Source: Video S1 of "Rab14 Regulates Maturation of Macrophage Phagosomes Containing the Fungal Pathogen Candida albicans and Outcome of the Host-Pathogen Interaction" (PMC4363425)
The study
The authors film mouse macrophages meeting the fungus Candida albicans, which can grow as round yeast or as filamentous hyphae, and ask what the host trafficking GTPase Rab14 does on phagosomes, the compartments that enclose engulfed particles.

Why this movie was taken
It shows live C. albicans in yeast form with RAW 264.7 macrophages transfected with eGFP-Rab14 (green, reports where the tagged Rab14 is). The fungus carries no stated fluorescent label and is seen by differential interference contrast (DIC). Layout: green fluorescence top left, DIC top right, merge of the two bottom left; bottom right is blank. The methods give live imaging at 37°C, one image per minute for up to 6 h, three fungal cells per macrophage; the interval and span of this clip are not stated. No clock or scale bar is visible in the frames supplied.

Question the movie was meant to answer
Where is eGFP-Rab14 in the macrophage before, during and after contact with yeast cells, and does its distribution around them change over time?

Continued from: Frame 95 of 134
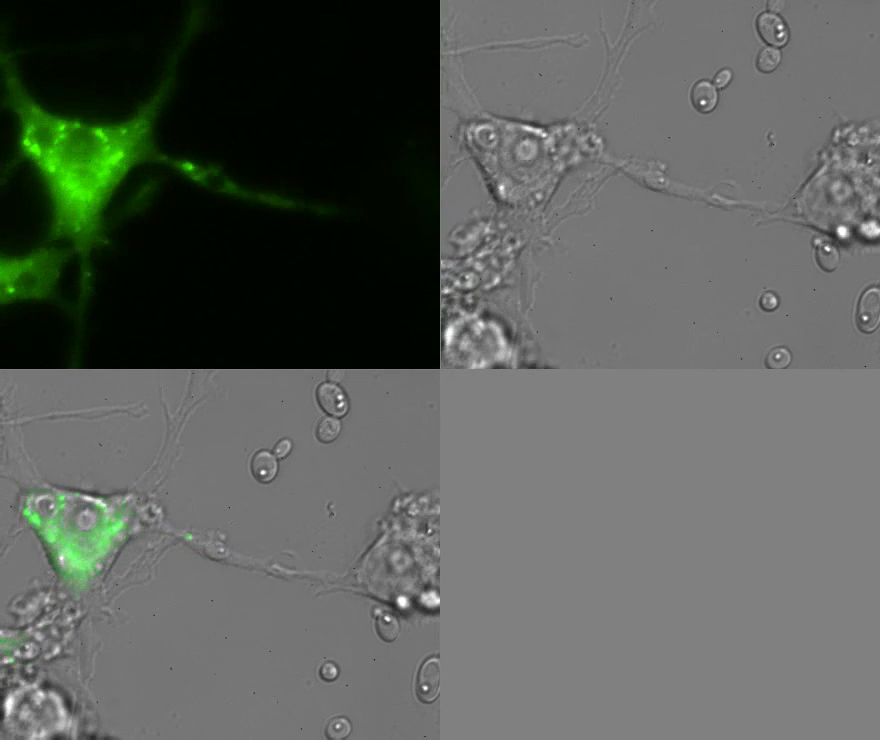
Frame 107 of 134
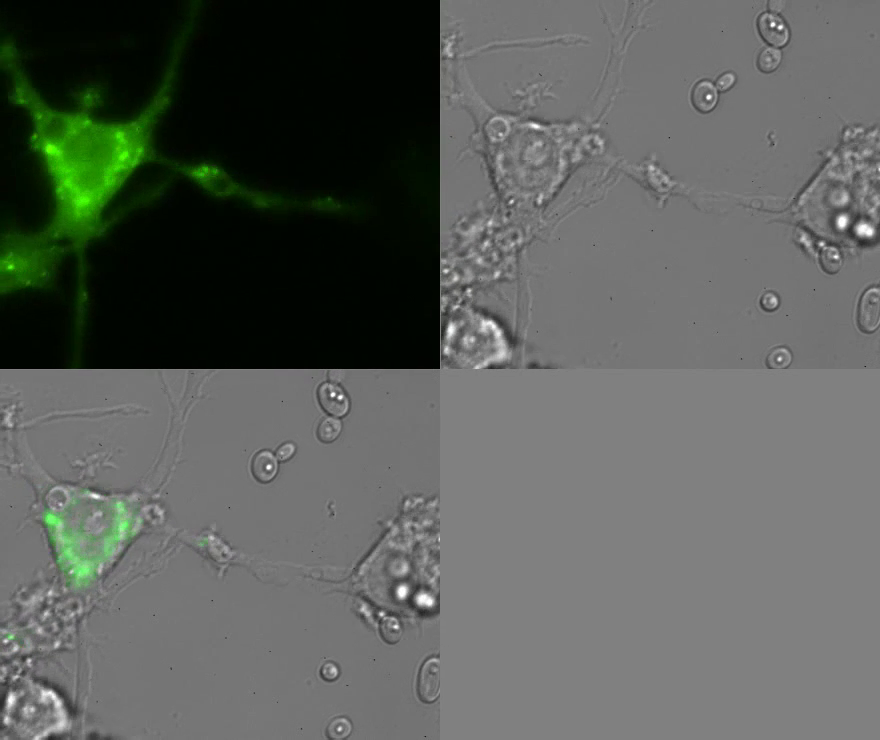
The expressing macrophage keeps both yeasts while the Rab14 bodies around the flank phagosome thin out. The many puncta around that yeast decline to a few, with one large bright body persisting on its inner side, and the dark gap becomes rounder and clearer with only a faint edge. Endosomes leaving or fusing, with Rab14 then released, would fit maturation. The gap's reopening means its narrowing by frame 95 was probably positional or focal, not progressive.

At the small yeast, Rab14 bodies stay on the cell-body side. The bright body there separates into several puncta along the neck, re-forms compactly, then spreads as a cluster against the phagosome. This suggests repeated endosome traffic without a lasting, even coat.

Along the strand beyond, a ruffled swelling filled with tagged protein travels to the neighbour's edge and subsides, probably an actin-driven wave carrying cytosol. New ruffles then rise around the small yeast and above the nucleus. The neighbour also ruffles beside its tethered yeast, which still looks external.

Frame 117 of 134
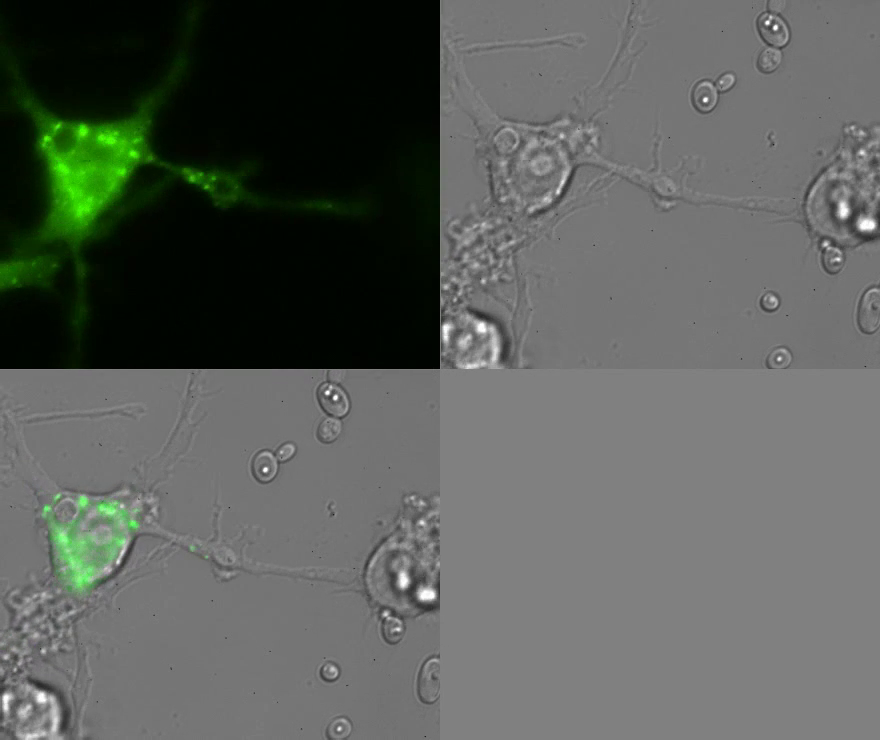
The expressing macrophage keeps both yeasts, and Rab14 bodies gather around their phagosomes again without restoring a bright, even rim. At the flank yeast, a bright cluster first collects on the phagosome's outer side, then discrete bodies spread around it, and by the end several large ones stud the dark gap's edge. The thinning seen by frame 107 was therefore not a final loss. As the yeast moves slightly deeper, repeated endosome docking is plausible, though crowding alone could look similar.

At the small yeast, puncta spread around an angular compartment, which then becomes a smoother, fainter outline as ruffles spread from the arm. That outline may partly be cytosol in thin membrane folds. Puncta next line up along the neck and end crowded on the cell-body side, supporting recurrent delivery from the cell body, probably along microtubules.

The ruffle above the nucleus collapses, and a swelling on the lower process comes and goes, consistent with local actin turnover. The neighbour's edge becomes smoother and rounder, its yeast still outside.

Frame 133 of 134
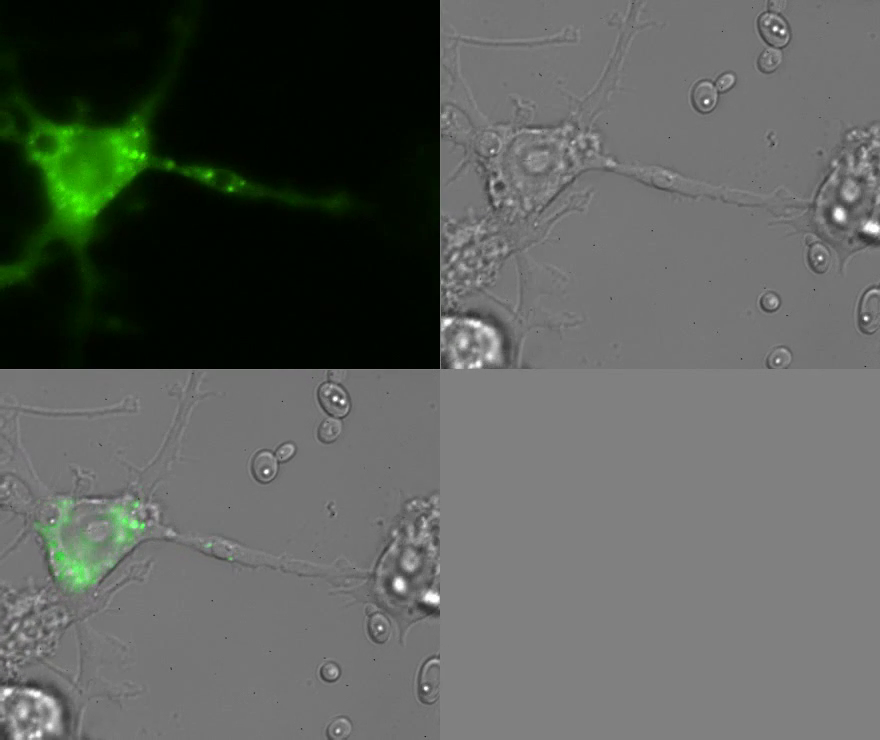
The expressing macrophage ends with both yeasts inside and Rab14 still coming and going around them, not settling into a bright coat. At the flank yeast, the large bodies lose prominence by mid-interval, leaving a dark gap with a softer, more continuous edge and few small puncta as the yeast shifts back toward the cell margin. Fusion or departure of endosomes would explain this, although surrounding cytosol could also make that edge.

Around the small yeast, Rab14 bodies spread from the neck side to both poles of a closed outline and remain mainly at the poles and along the neck. Delivery therefore probably recurs but is not confined to the cell-body side. The arm's ruffles mostly collapse into a spindle around its cargo.

A thin lobe first spreads beside the lower process, then a ruffle containing tagged protein rises above the nucleus and collapses, and the lower process spreads again. After a sharp protrusion on the flank, a dark-edged round body appears in the cytoplasm, probably a macropinosome.

The neighbour's tethered yeast stays outside, and its bud is clearly larger than when first seen, so this yeast is alive and growing. Overall, Rab14 marks new phagosomes strongly but transiently, then revisits them mainly as puncta; neither engulfed yeast shows a hypha, and phagosome maturity remains unknown.

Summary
The macrophage searches with actin-driven processes, wraps yeast in membrane and encloses each in a phagosome, while Rab14 moves between cytosol, perinuclear membranes and endosomes. The clip holds 56 distinct images, each shown two or three times; it would span about 55 min if taken at the stated one per minute.

From frame 1 to about 47, the expressing cell extends and withdraws processes beside two yeasts, with eGFP-Rab14 mostly perinuclear and in puncta. At frame 54 a distal arm reaches the small yeast; by frame 59 a sharp ring surrounds it. Between frames 59 and 73 the cell engulfs the flank yeast, which gains a strong ring and ends beside the nucleus. The smooth rings are brief: about frames 57–69 on the small yeast and 66–71 on the flank yeast. A second expressing cell at the field edge probably engulfs a third yeast, with a rim from about frame 54. Through frame 133, Rab14 puncta repeatedly gather and thin out around both well-seen phagosomes, with fainter outlines at times. Recurrent endosome docking, with Rab14 cycling on and off the membrane, is the likely mechanism, but fusion is not resolved and focus and membrane ruffles contribute.

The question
The movie shows clearly that the distribution changes, and gives a rough duration. Before uptake, eGFP-Rab14 is perinuclear and punctate, without a rim even when yeast lies against the cell (frames 1, 30). During or just after engulfment it forms a ring around each yeast (frames 54–59; 66). The smooth ring spans six distinct images on the small yeast and three on the flank yeast, so about 5 and 2–3 min at one per minute. Later the outline is uneven and puncta come and go (frames 85, 95, 133), so strong labelling is transient but association is not lost permanently. The study's companion movies support a membrane signal. With the mutant eGFP-Rab14S25N, engulfed yeasts appear as dark gaps without a bright rim, so cytosol around a phagosome need not make one. In the Rab7 co-expression movie, a wild-type eGFP-Rab14 rim also appears on a new phagosome and is soon lost. Limits are two clear uptakes in one cell, with no membrane, sealing or maturation marker here. The function of Rab14 is not tested in this movie.

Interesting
1. The small yeast's phagosome stays in the thin arm through frame 133, instead of being drawn to the nucleus, yet Rab14 puncta still visit it. Endosomes may serve remote phagosomes. Its retention is clear; the mechanism is uncertain. Track Rab14 with labelled microtubules and an acidification probe, with and without nocodazole.

2. The dense perinuclear Rab14 pool of frames 1–30 gives way to more dispersed puncta from about frame 54 onward, while the total signal hardly changes. Bleaching alone is therefore unlikely. Uptake may mobilize recycling membrane, but focus or cell shape could explain it; confidence is low to moderate. Compare volumetric imaging of cells with and without yeast, using Golgi and recycling-endosome markers.

3. Yeasts outside differ in growth. The budding yeast between the macrophages shows no obvious bud growth from frame 42 to 133, but the bud of the yeast tethered to the neighbour roughly doubles in width between frame 18 and 131. At least one outside yeast is growing, yet none visible forms a hypha. Absence of hyphae inside therefore does not show macrophage control. Confidence is moderate; test with timed imaging of yeast alone and a viability stain.

